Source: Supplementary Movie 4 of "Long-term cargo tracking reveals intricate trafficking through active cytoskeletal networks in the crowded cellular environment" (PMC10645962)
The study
The authors use interferometric scattering (iSCAT) microscopy, which needs no label, to follow many intracellular cargos in living COS-7 cells (monkey kidney fibroblast line) and study their transport along the cytoskeleton.

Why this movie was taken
The text cites it with the trajectory of one cargo near an intersection of cytoskeletal tracks, used to explain how position and speed were measured. No drug treatment is mentioned for it. It is a single grayscale panel, a small zoomed region, probably static-background-removed iSCAT (inferred from the text and the look of the frames). Gray level is scattering contrast, not fluorescence: cargos can appear as bright or dark spots, and other cell structures are visible too. Imaging was at 50 Hz; the printed clock runs from 0.00 to 64.92 s. A scale bar is drawn, but its length is not given in the material available. Which spot is the tracked cargo is not marked in the first or last frame.

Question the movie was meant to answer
How do the position and speed of a single cargo change over about a minute in this part of the cell?

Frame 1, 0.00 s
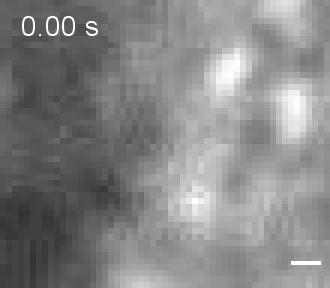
A COS-7 cell moves vesicles, endosomes, lysosomes and other cargos through a cytoplasm packed with organelles and filaments. In animal cells generally, kinesins carry cargo toward microtubule plus ends, dynein carries it toward minus ends, and myosins work along actin. A cargo often binds several motors at once, so it can run, stall, reverse or switch tracks, especially where filaments cross and a second track can capture it or an obstacle can block it. This recording follows one cargo near such an intersection for about 65 s at 50 Hz, fast enough to separate directed runs from jiggling in place.

At the start, this patch of cytoplasm already holds several strong scatterers: two compact, slightly elongated bodies lie close together, with others cut off by the field edges, and a weaker, more diffuse one sits apart from them. These are probably vesicles or small organelles, but without a label their identity is unknown, and so is which one is tracked. The mottled, darker cytoplasm beside them may hold weaker scatterers or other structures; because iSCAT contrast also depends on height, dark does not mean empty. No filament can be resolved, so tracks must be inferred from cargo paths, and one frame cannot show who is moving.

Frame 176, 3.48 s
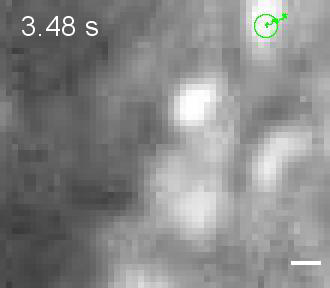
The tracked cargo is now identified: it is one of the scatterers that was cut off by the field edge at the start. It enters in small, uneven advances: a short step, a near-stall from about 1.2 to 2.9 s, then another move the same way. Its trail keeps one overall direction, so this looks more like interrupted transport than free diffusion. The motors may be working against drag or a local obstruction, or may be briefly disengaged.

The two neighbouring bodies travel farther, in broadly the same direction. The nearer one advances steadily, while the other slows near the end and changes from straight to bent, perhaps a flexible organelle following a curved path or two overlapping objects. The diffuse scatterer stays nearly in place, which argues against drift of the whole cell or stage. The shared heading suggests roughly parallel tracks, although movement of a local filament or membrane network could carry all three. Neither motor type nor track polarity can be read from this.

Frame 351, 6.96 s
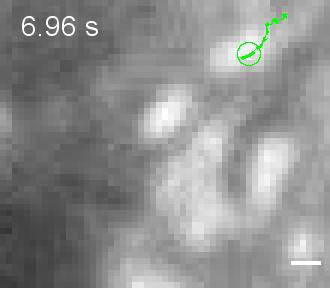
The tracked cargo changes from interrupted creeping to bursts of transport along a kinked path. It barely advances until about 4.7 s, then turns off its original heading, pauses, runs again, and curves back roughly toward that heading. Moving from one filament to another at a crossing could produce such a turn, as could a bent track; neither is resolved here. After each burst the cargo slips back along its fresh trail, and by 6.96 s it has retraced the newest stretch. Staying on one line fits a tethered cargo with opposing motors in competition, or elastic recoil of the track. Its scatterer also stretches into a band and then shortens, so a flexible organelle or two overlapping bodies could shift the tracked point.

The nearer neighbour also lingers until about 4.7 s, then advances. This shared timing leaves local network movement possible, though the bent body now stays put and straightens, which favours independent transport. A new compact scatterer appears beyond it near the end, having entered laterally or changed height.

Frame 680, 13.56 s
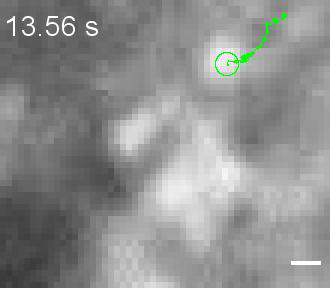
The tracked cargo stalls for at least 5.5 s, then breaks away. Until about 12.5 s it shuttles over a short segment and strays sideways, thickening the trail into a patch. It has not drifted off, so it is probably still tethered, with motors pulling against each other or an obstacle. Within about the next second it leaves on a flatter heading, ending in a small hook, as if it cleared a block or was captured by another filament at the crossing. Its scatterer also shortens from a band reaching ahead of the tracked point to a compact spot, so part of this jump may be the tracked point shifting forward along an elongated body.

The nearer neighbour also stalls, dimming and stretching into a faint rod from about 9 s, then gathers at its leading end and advances in that last second, farther and at a steeper angle. Its front may have been pulled while its rear lagged, though a tilt or overlap could look alike. The bent body instead moves early, abutting the diffuse scatterer by about 8 s. Other cargos keep moving during the stall: two compact bodies cross beyond the cluster in turn, and at about 12.6–13 s another runs the opposite way from the field edge into it. Transport here is therefore bidirectional, and this mixed timing argues against one shared network movement.

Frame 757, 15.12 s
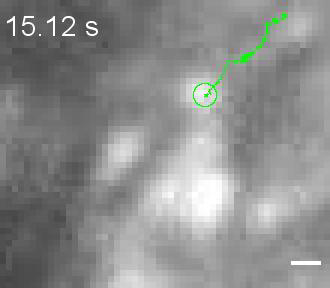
The tracked cargo keeps travelling after its breakaway, so it is probably on a usable track rather than having slipped past a block by chance. The hook at 13.56 s was the start of a turn: the cargo swings onto a steeper heading close to its original one. It moves fastest until about 13.8 s, then more slowly and steadily until about 14.9 s, where it sidesteps and nearly stops. The sharp corner would fit a switch at a filament crossing, though a bent track is still possible. It halts near the upper edge of the crowded cluster formed by the bent and diffuse bodies, so crowding may be what slows it.

The nearer neighbour makes a shorter advance on a similar heading and also slows, again compatible with parallel tracks or local coupling.

Beside the cluster, a dark spot strengthens until about 14.4 s and fades; by 15.12 s the adjoining part of the cluster and a separate compact spot have brightened. iSCAT contrast can reverse with height, so vertical movement may contribute, as may arrival of other cargos.

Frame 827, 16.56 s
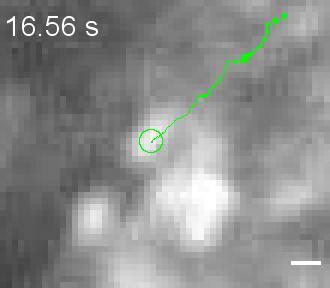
The tracked cargo ends its pause and makes another directed run, so crowding by the cluster did not block it for long. It stays almost in place until about 15.4 s, drops onto a short steep segment, then takes a flatter, fairly straight path past the cluster's flank, fastest at about 16.1–16.3 s and slower afterward. Motors have probably re-engaged on the same bent filament or a crossing one.

The nearer neighbour stretches along its direction of travel into a long, faint rod by 15.6 s, then gathers into a compact spot at its leading end and stops by about 16.3 s. A flexible organelle pulled from the front, its rear catching up, would do this; tilting or overlapping bodies could look similar. The cargo now sits near where the rod's rear end lay, so both may share a track or use adjacent ones.

Across the cluster, a compact body moves the opposite way, spreading and fading, while the cluster stays put. This favours separately driven cargos over bulk flow.

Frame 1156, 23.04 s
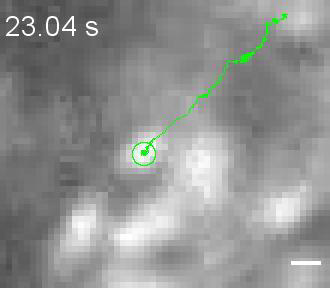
The tracked cargo loses its directed motion and enters another pause. After the last run it creeps a short way on a steeper heading until about 18.7 s, then spends the next four seconds or so jiggling over a small, compact patch of trail. Free diffusion would probably have carried it off in that time, so it is likely still tethered, held by opposing motors, a block or a filament crossing. The nearer neighbour also barely advances and stretches again along its heading, perhaps pulled at its leading end while its rear is held.

The cluster stays compact until about 20.9 s, then comes apart. By 23.04 s one body lies beside the tracked cargo and an elongated one reaches toward the neighbour, roughly parallel to the earlier runs. Overlapping organelles probably separated, one perhaps transported along a nearby track; fission of one organelle is possible but unproven. The cargo does not resume its run as the crowd opens, so that cluster may not have been its main obstacle.

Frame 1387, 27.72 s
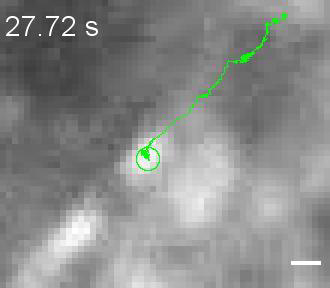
The tracked cargo stays paused, now for about nine seconds, while another body moves past it, so this stall is probably local to the cargo rather than a general halt in transport. It jiggles over the same small patch, then just before 27.72 s makes a short step sideways to its earlier run. It may be swinging on its tether or testing a crossing filament, but its scatterer also broadens, which could shift the tracked point.

The elongated body that emerged from the cluster reaches the nearer neighbour by 23.88 s, and the two form one compact, strong scatterer by 24.60 s. By 25.44 s this has become a long rod along the neighbour's former heading, later with a strong rear part and a fainter forward extension. The incoming body probably joined or passed the neighbour on a shared or adjacent track; overlap explains this as well as fusion does. The body left beside the cargo spreads and becomes more diffuse, perhaps by changing height or loosening into several objects.

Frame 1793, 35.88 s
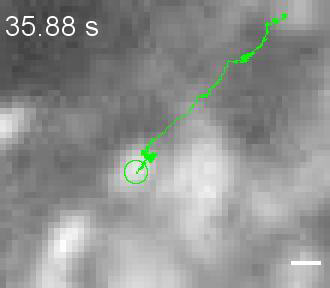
The tracked cargo stays held until at least 34.4 s, then resumes its former heading with a short advance in the last second and a half. The sideways step at 27.72 s led nowhere: the cargo kept wandering over the same confined patch, widening it, so the step was probably tether slack or a failed capture by a crossing filament. After roughly 16 s of pausing, leaving on nearly the old line suggests that motors re-engaged on the same track or a parallel one, though part of the step may be the tracked point shifting within a broad scatterer.

The rod ahead shortens into a compact rear body, with a separate one visible farther along by 33.12 s, which supports overlap over lasting fusion. The rear body stretches and advances as the cargo leaves, again hinting at local coupling. The diffuse body spreads against the cargo, then narrows by 35.88 s, so easing crowding could also have helped release it.

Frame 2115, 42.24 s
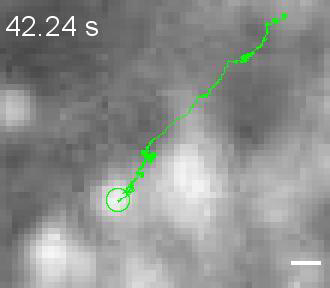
The tracked cargo keeps its tether and works forward in a stop-and-go crawl along nearly its previous line, probably on the same track with motors only intermittently winning. It slips back slightly and hovers until about 38.7 s, takes one quick step, creeps forward to about 40.7 s, then backs up along its newest trail by about 41.3 s. In roughly the last half-second it makes the largest advance of the interval, on a flatter heading. The slip-and-recover along one line fits opposing motors or recoil of a strained track; the final turn could be a bend or capture by a crossing filament.

The body ahead shortens from a rod running off the field into a compact spot and shifts forward over the same interval as the cargo, again leaving local coupling open, although its cut-off end makes the timing hard to judge. A body at the far side of the field moves roughly the opposite way until about 39 s, which argues against bulk flow. The diffuse body was broad again during the cargo's creep, weakening the idea that easing crowding released it.

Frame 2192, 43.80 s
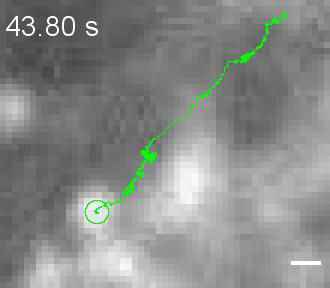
The tracked cargo turns its last-second advance into a real run on the flatter heading, unlike the sideways step at 27.72 s that led nowhere. It has probably committed to a crossing filament or rounded a bend in its own track. The run is in two bursts: the one already under way ends at about 42.4 s, after which the cargo hovers and hitches slightly sideways until 42.84 s, then moves again until about 43.3 s, covering about half a scale-bar length at roughly one bar length per second. Its motors then nearly stall, and the cargo barely shifts by 43.80 s.

The body ahead moves on a steeper heading toward the field edge and loses contrast, so its path now differs from the cargo's. This weakens the idea of a shared track or tight coupling. Meanwhile a diffuse body spreads and brightens between them, its signal reaching the cargo at about 43.3 s, just as the cargo slows. Contact or crowding could cause the stall, but the two may lie at different heights, and motor disengagement or opposing motors remain equally plausible.

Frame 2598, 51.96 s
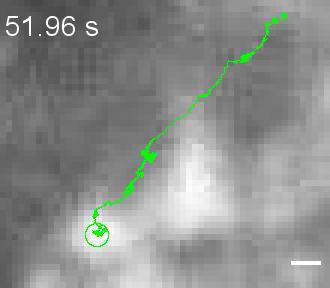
The tracked cargo's run gives way to another stall, then one sharp step and renewed trapping. It creeps only slightly until at least 46.56 s, then steps onto a much steeper heading by 47.88 s. For the next four seconds it wanders over a small patch, spread mostly across that heading, so it is probably still tethered, with slack or weak pulls toward a crossing filament. The flatter heading that I read as a commitment at 43.80 s was therefore brief: a crossing or bend still fits, but a lasting track switch does not.

The diffuse body rises against the cargo by 46.56 s, roughly opposite to its overall travel. It then bridges the cargo and the tall body behind, and by 50.64 s appears gathered into that body. The cargo steps as it passes, so clearing an obstacle may have released it. Overlap could pull the tracked point sideways, but the cargo stays displaced after the signals separate, so most of the step is probably real.

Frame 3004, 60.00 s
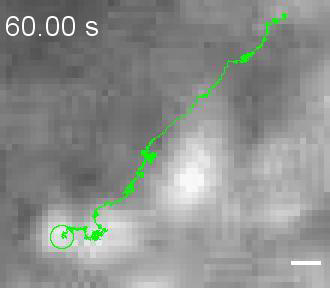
The tracked cargo escapes its trap sideways, leaving across the steep step that brought it there. It wanders until about 53.3 s, edges outward by 54.6 s, makes a short hop at right angles by 56.04 s, then runs along a narrow, straight line. By 58.68 s it has slipped back along that line, and by 60.00 s it has passed its earlier farthest point and hooked slightly. Reversing on one line suggests attachment to a crossing filament, with opposing motors or elastic recoil causing the slip. This supports the earlier guess that sideways wandering reflected pulls toward such a filament.

The tall body stretches toward the cargo by 54.60 s, then appears to divide: its main part gathers into a compact spot while a fainter part moves up behind the cargo, reaching roughly its vacated position by 60.00 s. Separation of overlapping organelles explains this as well as fission does. The fainter part may be following a shared track or crowding the cargo forward, though its approach alone proves neither.

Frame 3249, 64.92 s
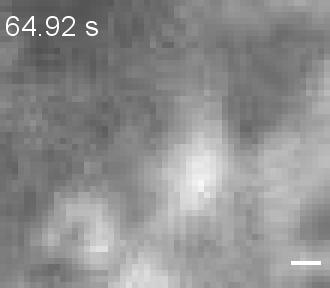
The tracked cargo loses its run and is trapped again, probably still tethered near a crossing. Having gone slightly past its 60.00 s position, it turns back by about 60.4 s on a displaced path instead of retracing its line, then circles and fills a small patch until about 64.1 s. Opposing motors, a slack tether or a moving filament could cause this, and the looping weakens my case for firm attachment to one straight track. The fainter follower merges with the cargo's signal into a band without driving it on, so crowding from behind looks less likely.

In the last second the tracked point hops outward by about half a scale-bar length, past its earlier farthest point, and is still there at 64.80 s. This may be a new escape along the sideways line. The band dims and separates at the same moment, however, so the tracked point may instead have moved to one part of a changing scatterer. By 64.92 s the band has become an arch around a darker centre, with its outer limb close to the last marked position. A height change may have reversed its contrast, or the overlapping organelles may have bent or separated; the unmarked final frame cannot decide. Another body appears nearby from about 62.5 s, while the tall one holds.

Over the minute, the cargo advances through brief runs separated by long, local stalls.

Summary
COS-7 cells move vesicles and organelles with motors along filaments; several motors on one cargo can compete, stall or switch tracks. Here neither motors nor filaments are visible, so tracks are inferred from paths. The tracked cargo crept in from the field edge, turned along a kinked path by 6.96 s, then stalled until about 12.5 s. It broke away, and apart from a pause near 15 s ran past a cluster of other bodies by 16.56 s. From about 18.7 to 34.4 s it wandered over one small patch while another body passed it and joined or overlapped a neighbour ahead. It then crawled stop-and-go, ran on a flatter heading at about 41.8–43.3 s, and stalled again. One steep step by 47.88 s led to renewed trapping, a sideways escape at about 55–60 s, circling until about 64.1 s and a final outward hop. Confinement during stalls suggests a tether, and slips along its own line suggest opposing motors or filament recoil. In other cells, pauses take up much of the travel time and appear to be motor-engaged states held back by local resistance (PMC12937800), and endolysosomes pause where microtubules cross with little space between them (PMC5482975); both would fit, but neither is shown here.

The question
The movie answers this partly. Position is clear: the cargo moves mainly in one overall direction, with kinks, ending its marked path in a sideways excursion. From its first marked position it lies about 2.5 scale-bar lengths away at 13.56 s, 6.6 at 27.72 s, 9.1 at 43.80 s and nearly 11 at its last mark, a net average near 0.17 bar lengths per second. Speed is far from constant: averaged over about a second it stays below 0.5 bar lengths per second for nearly 90% of the time. The main bursts reach about 1.8 (13.5–13.9 s), 2.5 (16.0–16.4 s) and 1.3 (41.8–42.4 s), with a slower one near 1.1 (42.84–43.3 s). About a third of the net distance is covered between 13.2 and 16.6 s. Absolute speed needs the scale-bar length. Shape changes and overlap can shift the tracked point, most seriously at the final hop; the first and last frames are unmarked, and the cause of each stall remains unresolved.

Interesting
1. The cargo and the neighbour ahead move together for the first 16.5 s: their velocities along the travel direction correlate strongly (about 0.85, against 0.13 for the nearby cluster), and the neighbour's path lies within about 0.6 bar lengths of the cargo's. They stay about 3–4 bar lengths apart until about 42 s, although other bodies join or leave the neighbour, then diverge by 43.80 s. They may have shared a track, been transiently linked or ridden a moving filament. Confidence is high for the early co-movement, low for its cause. Following both with labelled microtubules and ER, then cutting the filament between them, would test this.

2. The neighbour twice dimmed and stretched into a rod, then gathered at its leading end as it advanced (about 9–13.5 and 15.2–16.3 s). It could be a flexible organelle pulled from the front, although tilt, a height change or overlap would look similar. Confidence is moderate for the shape change, low for the mechanism. Simultaneous lysosome, endosome or mitochondrial labelling, with dynein or kinesin inhibition, could test it.

3. One place beside the cargo's path holds a strong scatterer almost throughout the movie, while bodies gather there and leave. It could mark a filament crossing, an anchored organelle or a contact site where cargos collect. Confidence is high for the persistent occupancy, low for its meaning and for whether the same object stays. Longer recordings with cytoskeletal and organelle labels, then local filament cutting, would test it.

